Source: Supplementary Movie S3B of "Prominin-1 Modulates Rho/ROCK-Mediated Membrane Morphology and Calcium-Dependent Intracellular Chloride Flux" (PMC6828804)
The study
The authors examine what Prominin-1 (Prom1/CD133), a five-pass membrane protein linked to inherited retinal degeneration, does in cultured cells, including cell shape and intracellular chloride.

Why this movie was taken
It is the knockout half of a pair (S3A is wild type). It shows mouse embryonic fibroblasts from Prom1-knockout embryos, loaded with the chloride-sensitive dye MQAE in Krebs-HEPES buffer, which the authors call low-chloride medium. Chloride quenches MQAE, so a brighter signal is read as less intracellular chloride and a dimmer one as more. The calcium ionophore A23187 (5 µM) was added at time 0 to provoke calcium uptake; calcium itself is not imaged. Single greyscale confocal panel, 1 min intervals up to 15 min after ionophore (16 frames; no clock printed, so taking the first frame as time 0 is inferred from the text). Scale bar 10 µm.

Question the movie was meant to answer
In cells lacking Prom1, does the MQAE signal change after the ionophore is added, and if so how much, when and where in the cell?

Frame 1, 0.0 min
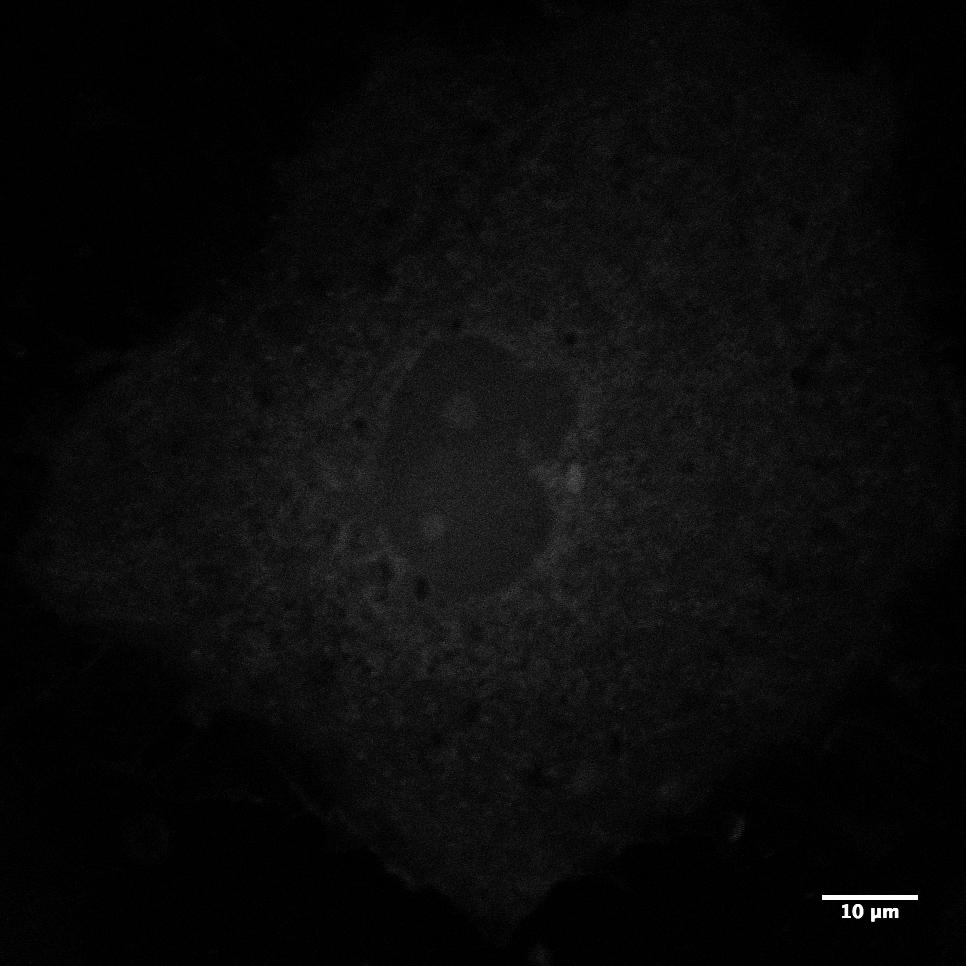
A fibroblast holds its cytosolic chloride by balancing uptake, largely through cotransporters such as NKCC1, against exit through KCC cotransporters, exchangers and channels. In many cells, a calcium rise opens calcium-activated chloride channels, including TMEM16 family members; with little chloride outside, the gradient should then favour efflux, and MQAE would be relieved of quenching and brighten. A23187 tests this by carrying calcium across membranes in exchange for protons, bypassing receptors. Because this cell lacks Prom1, the test is whether that calcium-to-chloride step still works without it.

At the inferred moment of ionophore addition, one broadly spread fibroblast, with a tapering process and a large indented nucleus, gives a weak MQAE signal throughout. This dim state fits substantial resting chloride, but low dye loading or detector gain could also explain it, so only change from this baseline will be informative. Only the granular cytoplasm hugging the nucleus is slightly brighter than the nucleoplasm; the thin margin is about a third as bright, as expected where little cell depth contributes dye. Two probable nucleoli stand out, and a small brighter cluster sits in the nuclear indentation, perhaps Golgi or endolysosomes. Small dark spots are probably vesicles or lipid droplets that exclude dye. These differences may reflect dye partitioning, binding or thickness rather than local chloride. The cell looks intact and well attached.

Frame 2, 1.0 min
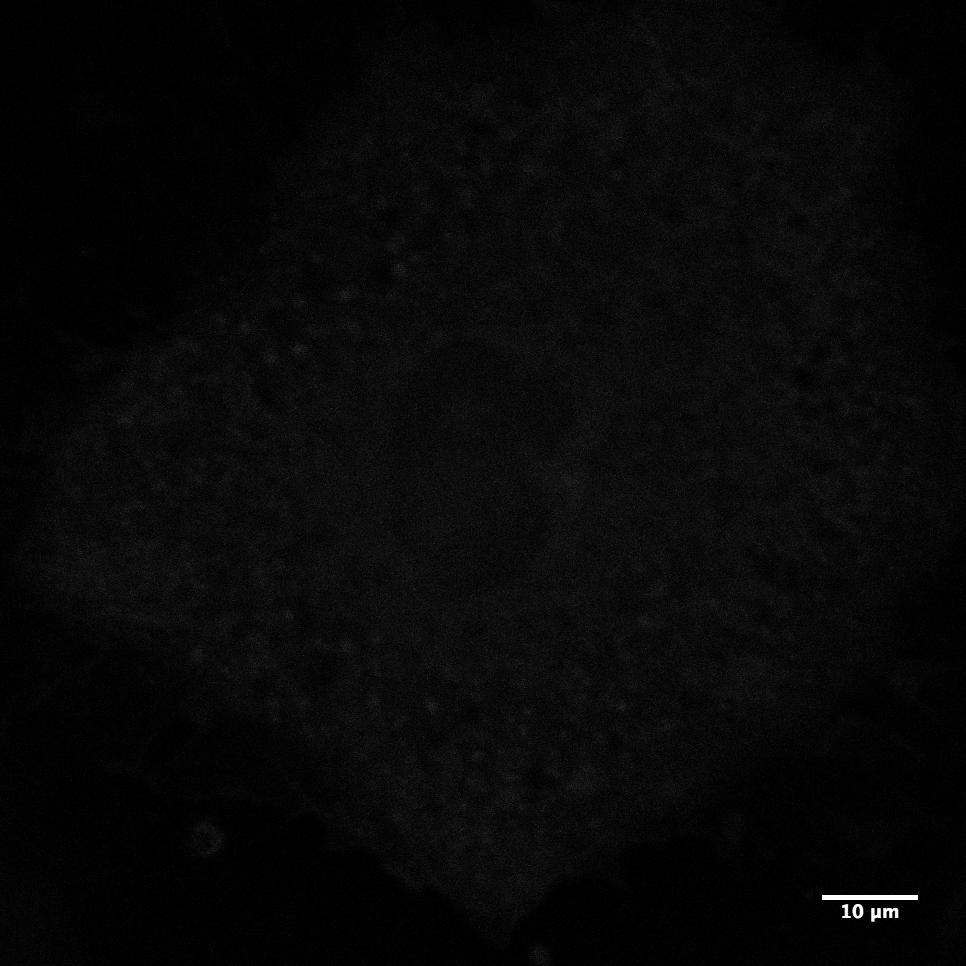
The knockout cell shows no chloride-loss signal in the first minute: MQAE falls by more than half in the nucleus and the thick cytoplasm around it, while the thin margin loses less than a tenth. Read literally, dimming means chloride rose, but small ions equilibrate through the cell, so a real rise should have quenched the margin as well. This uneven loss fits a focal plane that has moved toward the substrate, below the thick cell centre: the nucleoli have vanished, the nuclear border has weakened and a faint ring outside the cell has sharpened. Simple dye bleaching or leakage should not spare the margin either. The drop is therefore poor evidence for chloride entry.

Many small faint puncta now stand out in the peripheral cytoplasm, with few around the nucleus. They are probably endolysosomes or other vesicles retaining dye, newly in focus. The juxtanuclear cluster persists, fainter. The cell keeps its outline and shows no retraction or blebbing, so gross shrinkage or rupture does not explain the dimming.

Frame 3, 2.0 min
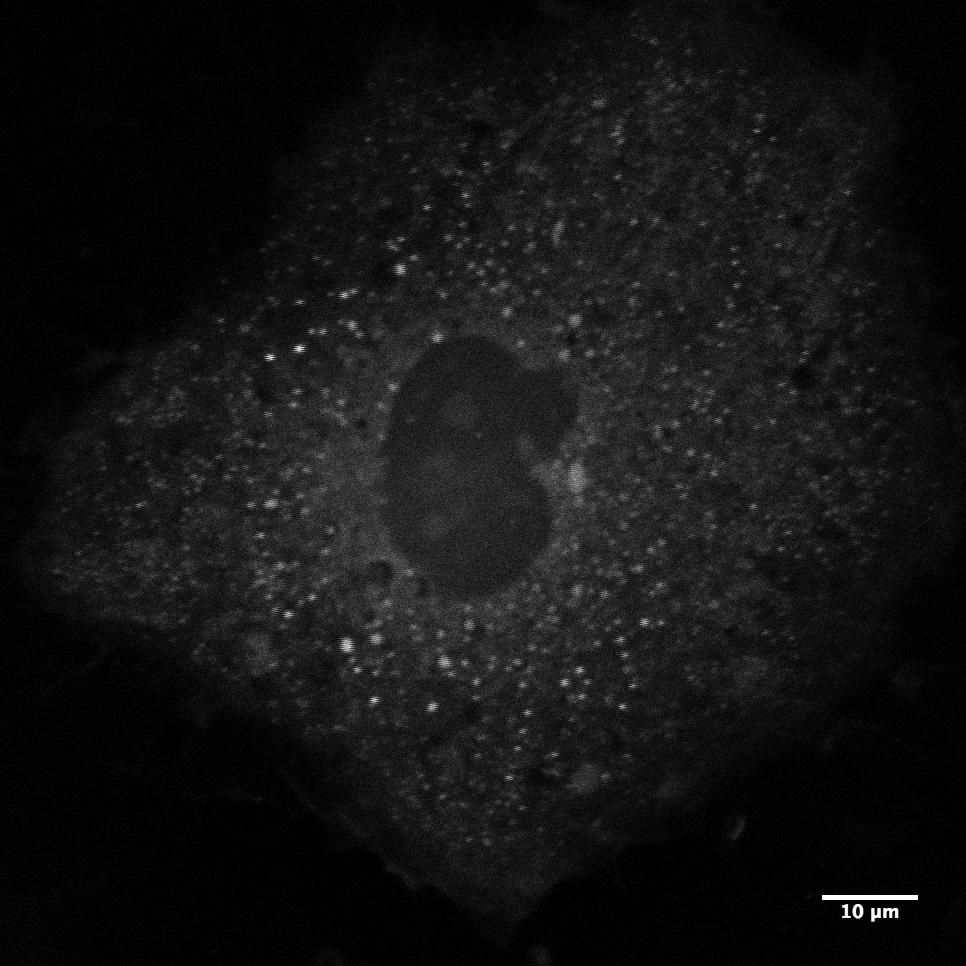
The knockout cell's MQAE signal not only recovers within this minute but overshoots its starting level, the direction expected if calcium-activated channels had let chloride leave. The nuclear border, its indentation and the nucleoli are crisp again, so refocusing to mid-nucleus probably explains the rebound from 1 min. Against 0 min, at a similar plane, nucleoplasm is about a third brighter and the cytosol next to the nucleus about half brighter. A modest fall in cytosolic chloride is therefore possible, since small ions equilibrate through nuclear pores and both should brighten; a small difference in plane or detection could do the same.

Bright puncta now crowd the cytoplasm, including the perinuclear zone, where almost none stood out at 0 min, so they are not confined to the basal layer. They are probably endolysosomes concentrating dye; low luminal chloride is possible, but MQAE intensity cannot separate it from dye accumulation. The juxtanuclear cluster also brightens. The outline is essentially unchanged, so the cell shows no obvious shrinkage from salt loss. Only a sustained rise in this plane would support efflux without Prom1.

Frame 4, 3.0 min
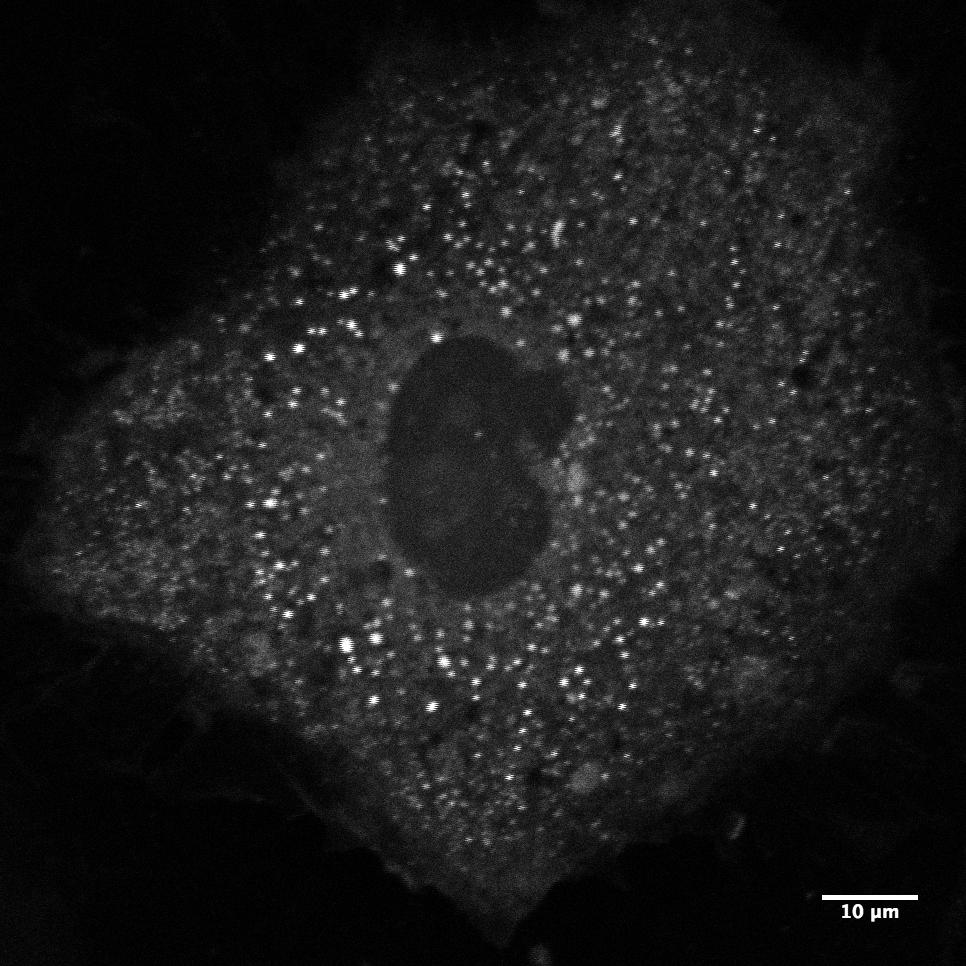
The knockout cell's response is now mainly vesicular: the larger puncta roughly double in brightness, while the nucleoplasm and the cytosol beside it barely change. Between resolved puncta, signal does rise toward the edge, by about half in the thin margin. A large fall in cytosolic chloride should have lifted the nucleus and perinuclear cytosol too, so the marginal rise more probably comes from unresolved small vesicles, dye-bearing membranes or a slightly lower focal plane. This minute gives little support for strong efflux across the plasma membrane.

Most of the brightest puncta are the same vesicles in nearly the same places, so existing compartments are gaining signal rather than new ones being delivered. The nucleoli have softened, suggesting a small focal shift, but the nuclear edge stays sharp and puncta brighten across the cell, so focus alone is an unlikely cause. If these are endolysosomes, A23187 could be dissipating their proton gradient and so lowering luminal chloride through ClC-type exchange; lysosomes normally hold more chloride than cytosol (PMC5526669), so they have much quenching to lose. Dye accumulation is just as plausible, and A23187 itself fluoresces under near-UV light and could collect in membranes. The outline is unchanged, with no visible shrinkage.

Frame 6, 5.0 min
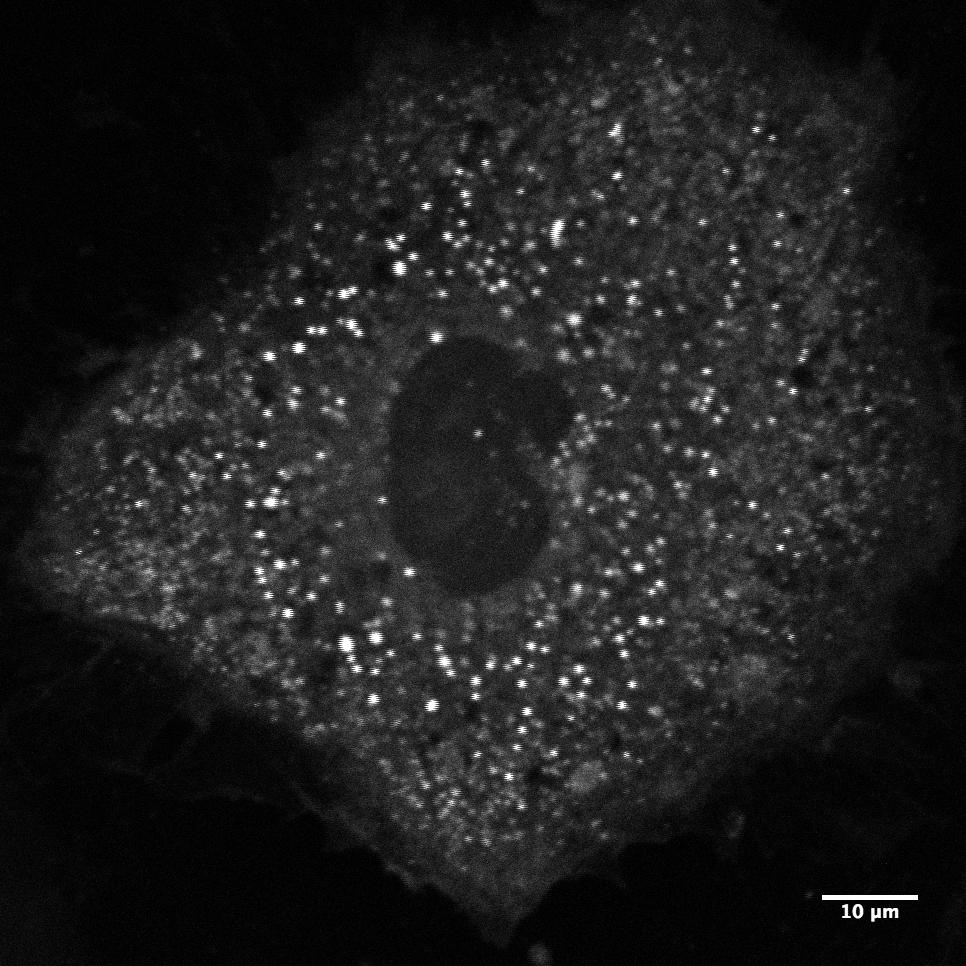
The knockout cell keeps concentrating MQAE signal in its vesicles while its cytosol and nucleus go the other way. Vesicles gain about a fifth, nearly all from 3 to 4 min, most clearly the larger ones ringing the nucleus, and then hold level to 5 min. Nucleoplasm and the cytosol next to it lose roughly a tenth over the same two minutes, though the thin margin still gains. Dye moving from cytosol into vesicles would give this opposite pattern; some bleaching or a small return of cytosolic chloride could contribute. A growing cell-wide chloride loss through plasma-membrane channels is not supported in this cell.

Most bright vesicles hold their positions relative to the nucleus and one another, so continued filling or unquenching of existing compartments fits better than clustering or fusion. Their apparent enlargement may only reflect greater brightness. Such limited movement could mean that ionophore-raised calcium has slowed motor transport, though many vesicles are slow anyway. Small puncta over the nucleus also brighten, probably vesicles in envelope folds or just outside the optical plane. Nucleolar contrast fades further and some peripheral puncta blur, so slight focal drift may contribute.  The unchanged outline argues against gross shrinkage or lysis.

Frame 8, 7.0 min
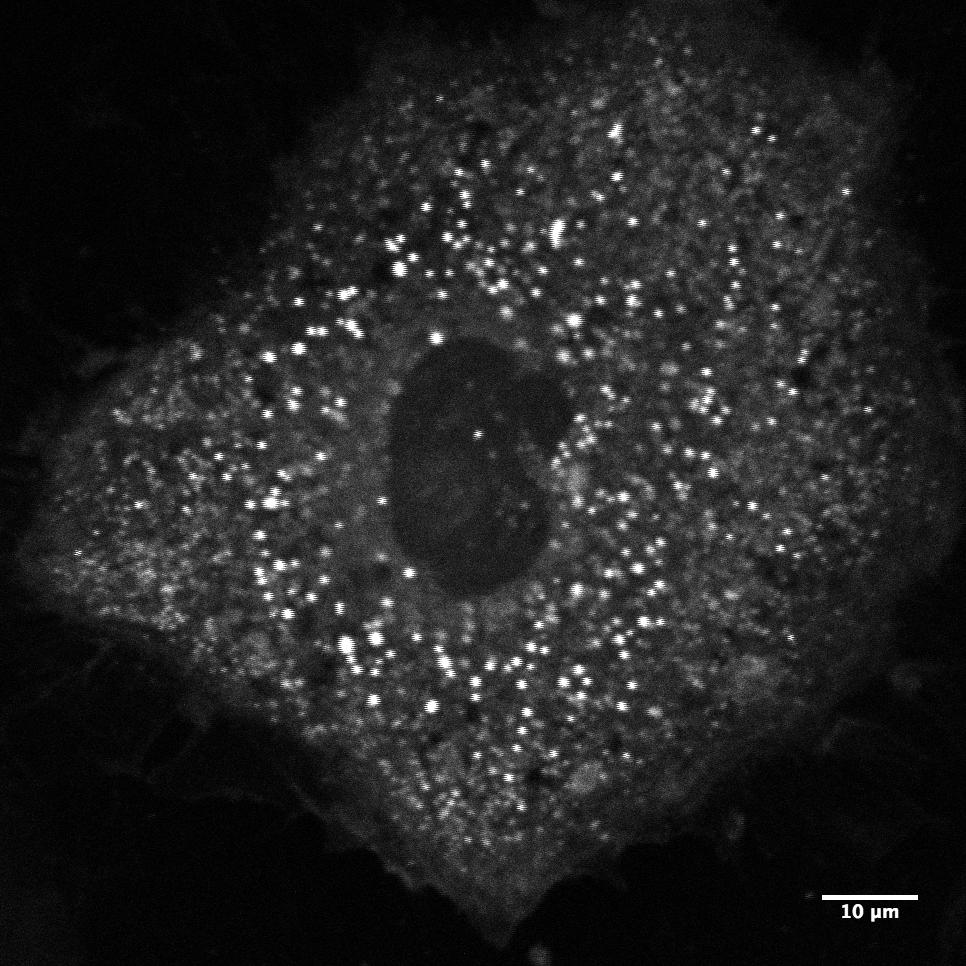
The knockout cell's response stays concentrated in vesicles. They hold roughly level from 5 to 6 min, then brighten by more than a quarter by 7 min, especially around the nucleus and in its indentation. Cytosol and nucleoplasm rise together in that last minute, by about a tenth, which only restores part of what the nucleus had lost since 3 min. Joint brightening is the direction of a small chloride loss, but a change in plane or excitation would also lift every compartment at once, so any cytosolic loss must be small. The nuclear edge and the puncta over the nucleus are preserved, making a large refocus unlikely.

Almost every bright vesicle can be matched at the same position after two minutes, with typical net shifts below about 0.1 µm a minute. In healthy fibroblasts, some endolysosomes would have travelled micrometres in that time, so transport may be stalled, perhaps by calcium overload or falling ATP, although the state before ionophore is unknown. Signal is thus building within resident compartments. MQAE is positively charged, so rounded mitochondria are another possible identity. Dye or ionophore accumulation, or lower luminal chloride, could still explain the gain. The cell stays spread and intact.

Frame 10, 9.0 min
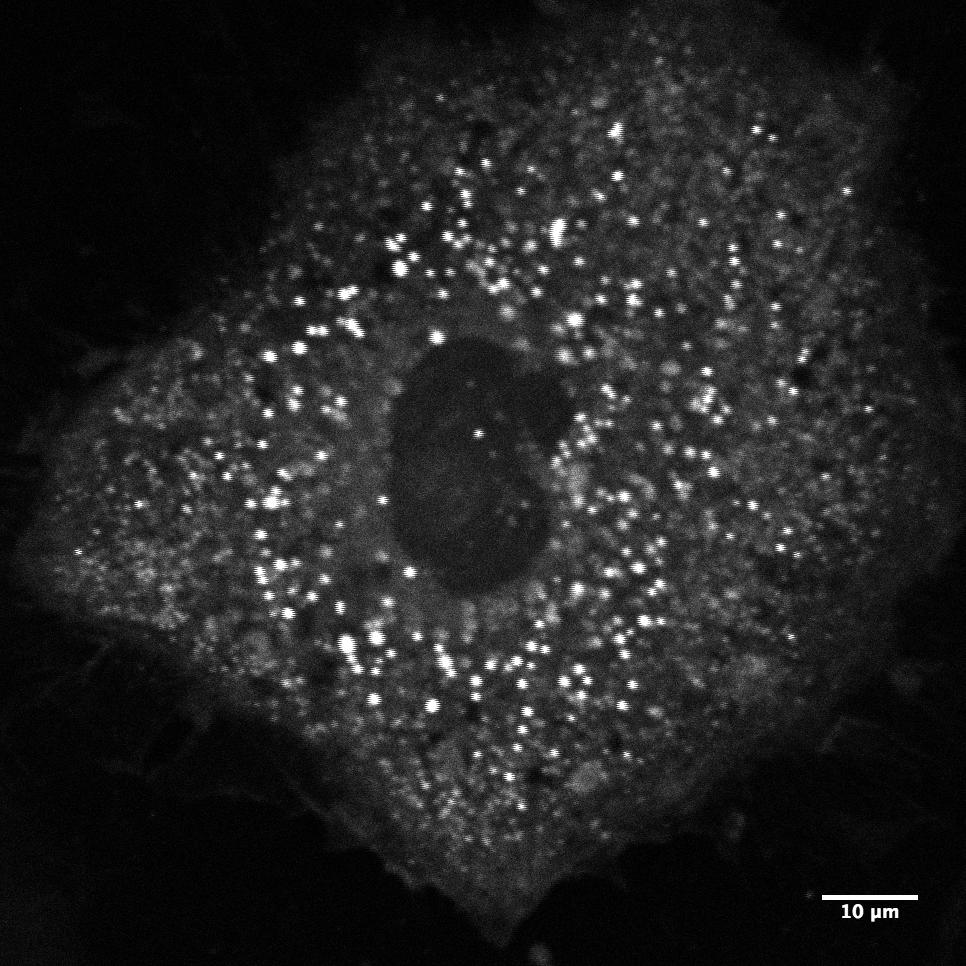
The knockout cell's vesicular response has largely levelled off. Around the nucleus and in its indentation, the same vesicles stay bright in the same places from 7 to 9 min, while cytosol and nucleoplasm show no clear rise. Their signal may be approaching a steady state, as it would if ionophore-driven ion exchange or dye loading were nearing equilibrium, although about half of the bright inner vesicles are saturated and could hide further gain. They also look slightly broader, which could be saturation, slight defocus or early swelling.

The puncta in the thin peripheral cytoplasm soften and fade steadily over these two minutes, by about an eighth. Vesicle-specific dye loss or renewed chloride quenching could do this, but a slight upward focal drift out of the thin margin is more likely, since larger vesicles nearer the nucleus stay bright.

The absence of long-range vesicle movement again fits stalled transport, and the unchanged outline argues against gross shrinkage or lysis. Nine minutes after ionophore, this cell still gives no convincing sign of a large cytosolic chloride loss, although without a calcium readout, failed calcium entry cannot be excluded.

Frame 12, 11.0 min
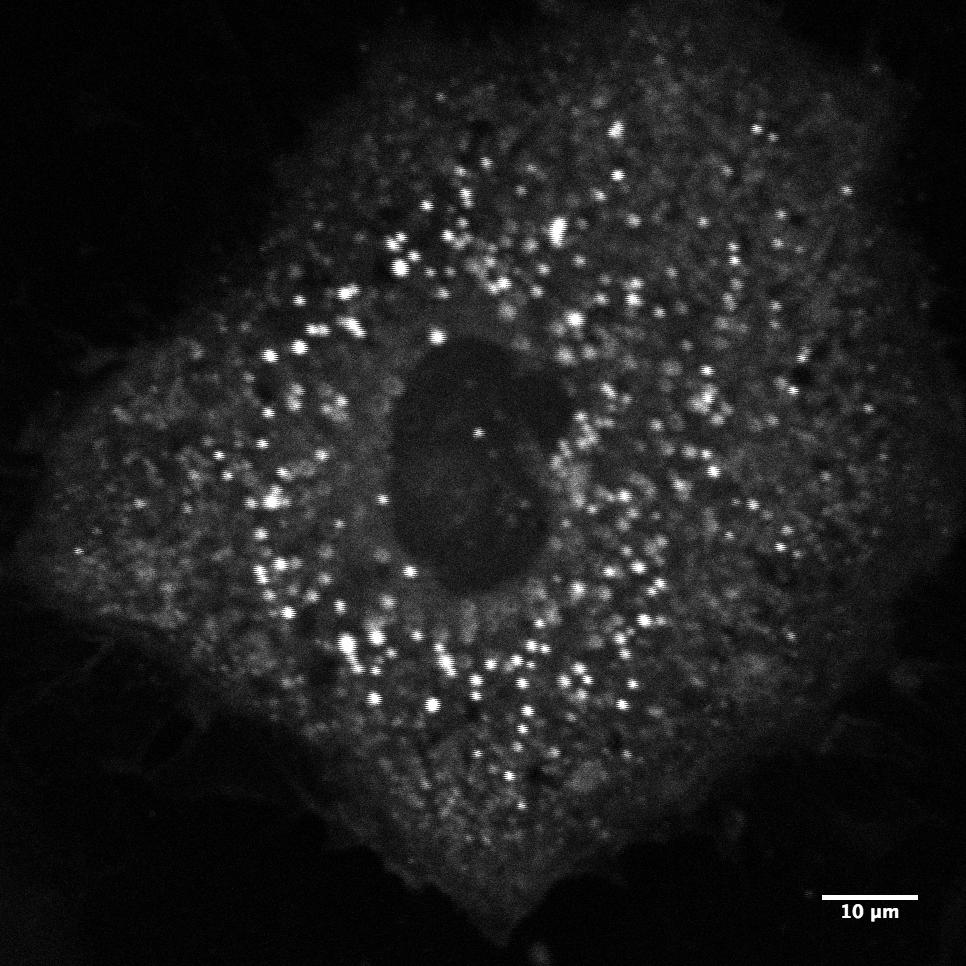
The knockout cell leaves its vesicular plateau between 9 and 11 min, and what changes is a loss of signal, not a delayed chloride-loss rise. Vesicle peaks fall by nearly a third, around the nucleus as well as in the thin margin, mainly from 10 to 11 min. Cytosol and nucleoplasm dim too, by about a tenth. Read literally, that would mean chloride returning to the cell, but the faint signal outside it drops by a similar fraction, so a change in focus or illumination explains the shared part more simply.

The vesicles stay in place as they dim and broaden. Their contents seem to remain enclosed: widespread endolysosomal rupture should have emptied many of them and probably spread dye through the cytosol. In mouse embryonic fibroblasts, A23187 does make some lysosomes fuse with the plasma membrane, often releasing only part of their contents (PMC439782), which could weaken peripheral vesicles. Here, though, neighbouring puncta soften together rather than flashing and vanishing one by one, and inner vesicles blur too, so continued focal drift is more likely, perhaps with some bleaching. Vesicle transport still looks stalled, and the spread outline holds without blebbing.

